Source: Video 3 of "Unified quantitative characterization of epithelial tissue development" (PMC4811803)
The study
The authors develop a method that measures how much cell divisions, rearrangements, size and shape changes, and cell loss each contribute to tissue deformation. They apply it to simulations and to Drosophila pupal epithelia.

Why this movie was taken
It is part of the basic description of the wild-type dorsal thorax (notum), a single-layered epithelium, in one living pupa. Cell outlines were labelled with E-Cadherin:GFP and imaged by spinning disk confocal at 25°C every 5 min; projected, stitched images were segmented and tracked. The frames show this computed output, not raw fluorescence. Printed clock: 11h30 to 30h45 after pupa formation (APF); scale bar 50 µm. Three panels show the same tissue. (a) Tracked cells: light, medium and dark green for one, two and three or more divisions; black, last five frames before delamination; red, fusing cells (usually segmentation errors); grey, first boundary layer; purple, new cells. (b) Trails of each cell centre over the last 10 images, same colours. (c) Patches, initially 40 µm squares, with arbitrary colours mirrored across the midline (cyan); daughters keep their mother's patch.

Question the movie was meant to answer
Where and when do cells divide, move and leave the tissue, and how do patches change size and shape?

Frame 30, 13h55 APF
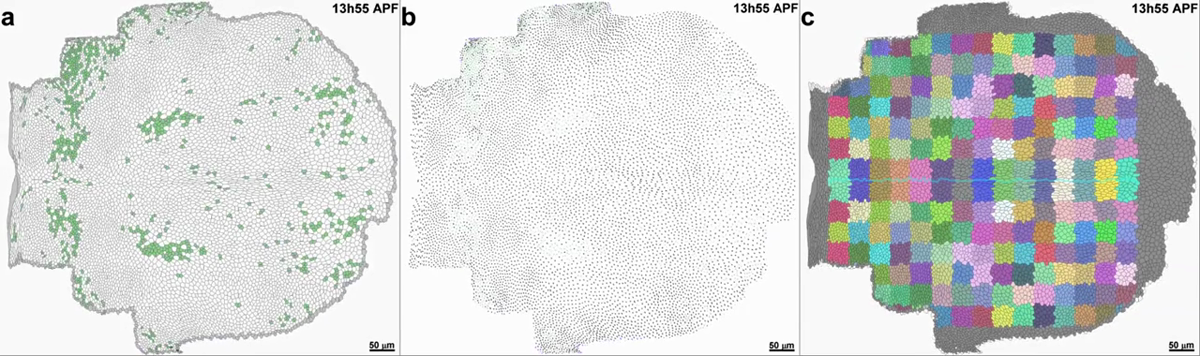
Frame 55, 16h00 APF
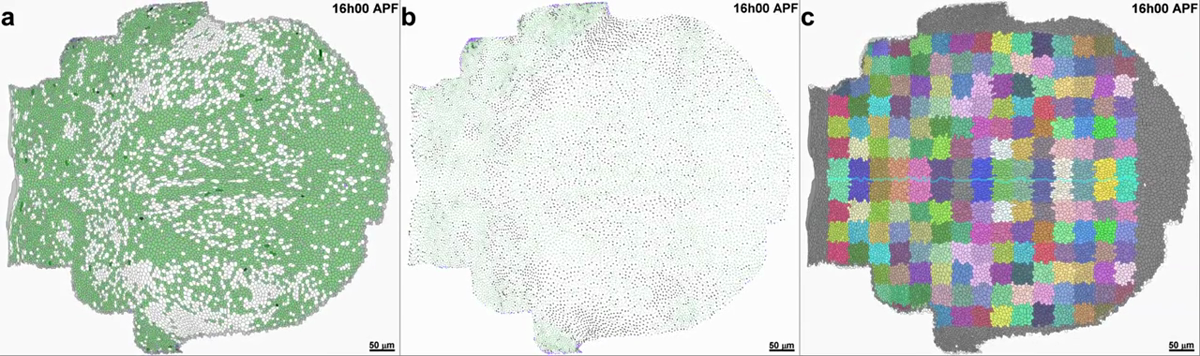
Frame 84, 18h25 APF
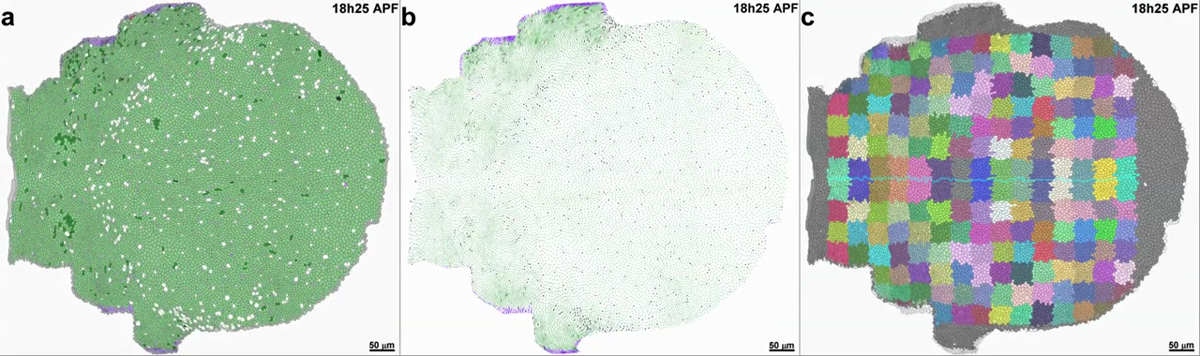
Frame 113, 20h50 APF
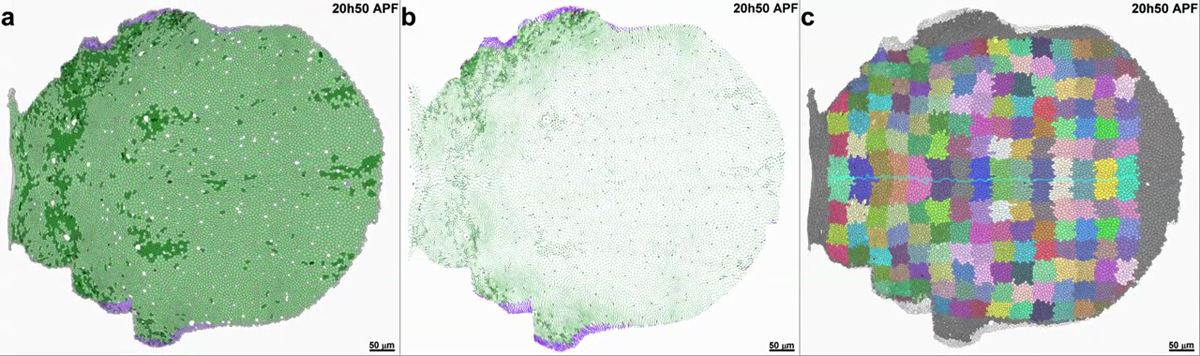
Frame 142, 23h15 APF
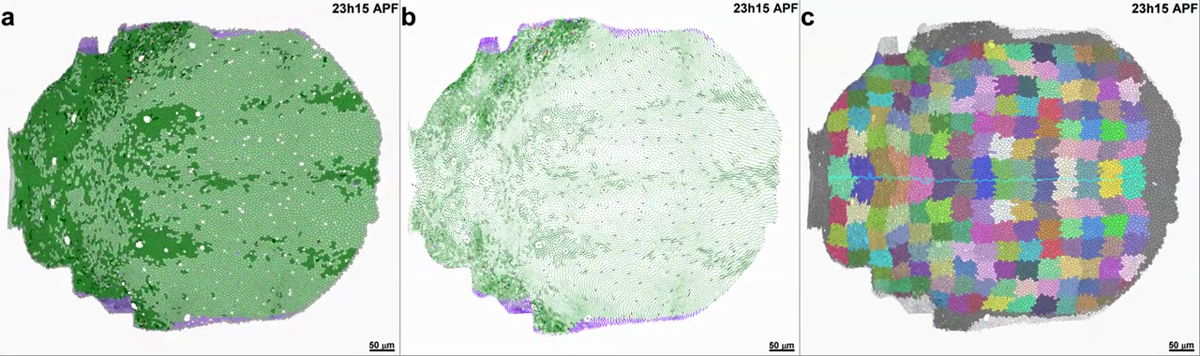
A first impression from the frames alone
Division order is partly inherited: early territories lead again and the late arc lags again. Seen: the posterior band and paired medial clusters start the first round and then the second. The posterior scutum arc, last to finish its first round (about 20h), broadly matches the belt of once-divided islands still present at 23h15-28h05. The lateral domains that divided late largely never enter a second round. Inference: one prepattern could set first-division time and be read again, or daughters could keep a fixed cycle length so initial phase propagates. The anterolateral scutum breaks the rule, since it divides early but re-enters only in narrow tracks, so timing alone cannot explain the number of rounds.

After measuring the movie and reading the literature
Early-dividing cells also divide again first
In one fly pupa's developing back, cells that divided early in the first round had daughters that divided early in the second, and late starters fell further behind, while position along the body largely went with whether a second division happened at all.

First, the limits. This is one animal, no perturbation could be tested, and single cells could be followed only in the scutellum field of Video 1, a crop of the same pupa.

The pupal notum divides in two main rounds, and the reader saw the order of the first kept in the second. It is. I followed the authors' patches as they deformed and read division colours inside each. In the 76 of 188 patches where half the area re-divides, early patches lead again (rho 0.85); both halves agree (0.90, n=52; 0.83, n=49). The posterior band and medial clusters lead twice. Tissue of the posterior scutum belt still undivided at 16h25 is about four times as likely to remain once-divided at 28h05 (0.39 versus 0.10). For the anterior columns the timing link is not established (0.42, n=13).

The reader offered a prepattern read twice, or a fixed cycle carrying phase forward. Of 354 first-dividing mothers tracked, 244 had a daughter seen to divide again. A mother's time predicts her daughters' (rho 0.86); the nearest other mother's hardly does (0.17), and exchanging outcomes among neighbours lowers it to 0.29. In this field timing is mainly carried by the cell. Position still counts: it predicts the interval as well as first-division time does (R2 0.35 and 0.28), and the mirror patch's first time predicts the second at 0.65.

The cycle is not fixed. The slope is 1.40 (1.26-1.57) within neighbourhoods, and the interval grows from 6.8 to about 8.5 h; mothers dividing before 15.8 h, little affected by the movie's end, give 1.60. Since T2 contains T1, the informative part is that the interval rises. Whether this reflects general slowing or an inherited slow state is untested; cell area explains a little.

Number of rounds is largely separate. At T1 14.5-15 h, 0.86 of posterior (7 patches) but 0.14 of anterior area (12 patches) divides again; AP column explains 85% of the variation, T1 11%. The anterior exception is real. Within columns 5-8, however, late patches re-divide less (partial -0.64, n=56), and in Video 1 T1 predicts re-division better than position, with censoring.

The source paper shows final counts and two waves, not this relation, in the parts opened; its figure supplements were not opened. Histoblasts show similar sister correlation without mother-daughter correlation, and progressive lengthening. What is left as new is the stretching of order in the notum. Decisive tests are delayed String or Tribbles clones, and a second animal.

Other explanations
1) One positional prepattern read twice: predicts that neighbours' first times substitute for a cell's own. In Video 1 they do not (0.86 own, 0.17 nearest neighbour, 244 mothers). But patch maps are mirror-symmetric (T1 0.77 over 92 pairs; mirror T1 to T2 0.65) and position adds to the interval, so it contributes. 0.15 as main cause of timing.
2) Fixed cycle length: predicts slope 1. Slopes 1.40 (CI 1.26-1.57) within neighbourhoods and 1.60 (CI 1.46-1.78) in early mothers exclude it as a full account. 0.05.
3) Tissue-wide slowing with time acting on carried phase: predicts similar intervals in different regions at matched T1. Largely seen (T1 15-15.5 h: 7.4, 7.2, 7.0 h), less so at 15.5-16 h (7.8, 7.6, 6.8) and 16-16.5 h (8.1, 8.7). Not separable here from an inherited slow state; this is how phase is stretched, not a competitor to carried phase.
4) Cell size: mothers larger at the start divide earlier (rho -0.56, n=406 daughter records) and larger-born cells have shorter intervals (-0.27), but T1-T2 stays 0.79 after both areas; larger sister does not reliably go first (-0.09, p 0.25, 163 pairs). Apical area is not volume. Contributory.
5) Tracking artefact: my re-tracking was not checked by hand and lost 225 of 708 daughters; wrong links to neighbours should weaken the link, as the swap test shows. The patch method, which does not link cells, agrees.
6) Right-censoring: lowers the share of late cells seen to re-divide (0.45 of 60 with T1 after 17 h by 27h25), so that is not proof of exit.

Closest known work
Nearest: PMC8967408 (opened at passages; abdominal histoblasts). Sisters' cycle times correlate (Pearson 0.55), mother-daughter hardly (0.04), and a narrow spread of cycle times is considered as the source of oscillating division rate. Same: sister correlation (0.58 here) and phase kept across rounds. Left as new: in the notum the second interval rises with the time of the first division, so the order is stretched, and this holds against close neighbours.
PMC4958321 (opened at passages; notum): first-division timing after G2 arrest depends on Notch, String/Cdc25 and Wee1; says all epithelial cells divide once. No second-round timing in passages read.
PMC2672598 (opened at passages; histoblasts): G2 release by ecdysone and String, then progressively longer, less synchronous cycles. Same: later cycles longer. No first-to-second relation per cell in passages read.
PMC8933001 (opened at passages): first-division wave of SOPs, not epithelial cells.
PMC5155522 (search abstract only): ecdysone and two phases of cell cycle exit.

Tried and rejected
Static pixel regions (0.21 colour agreement). Constant cycle length (slope 1). Position alone as source of timing in Video 1. Sister size difference as cause. T1 alone as predictor of number of rounds over the whole notum (R2 0.11; within columns 0-4 rho -0.05, n=52; columns 9-14 -0.19, p 0.10, n=80), although it does predict in columns 5-8 (partial -0.64, n=56). Anterior timing test too small (0.42, n=13, p 0.16). Third round: n=24, rho 0.58, median interval 6.8 h, biased to early cells. Video 1 as an independent replicate (same animal).

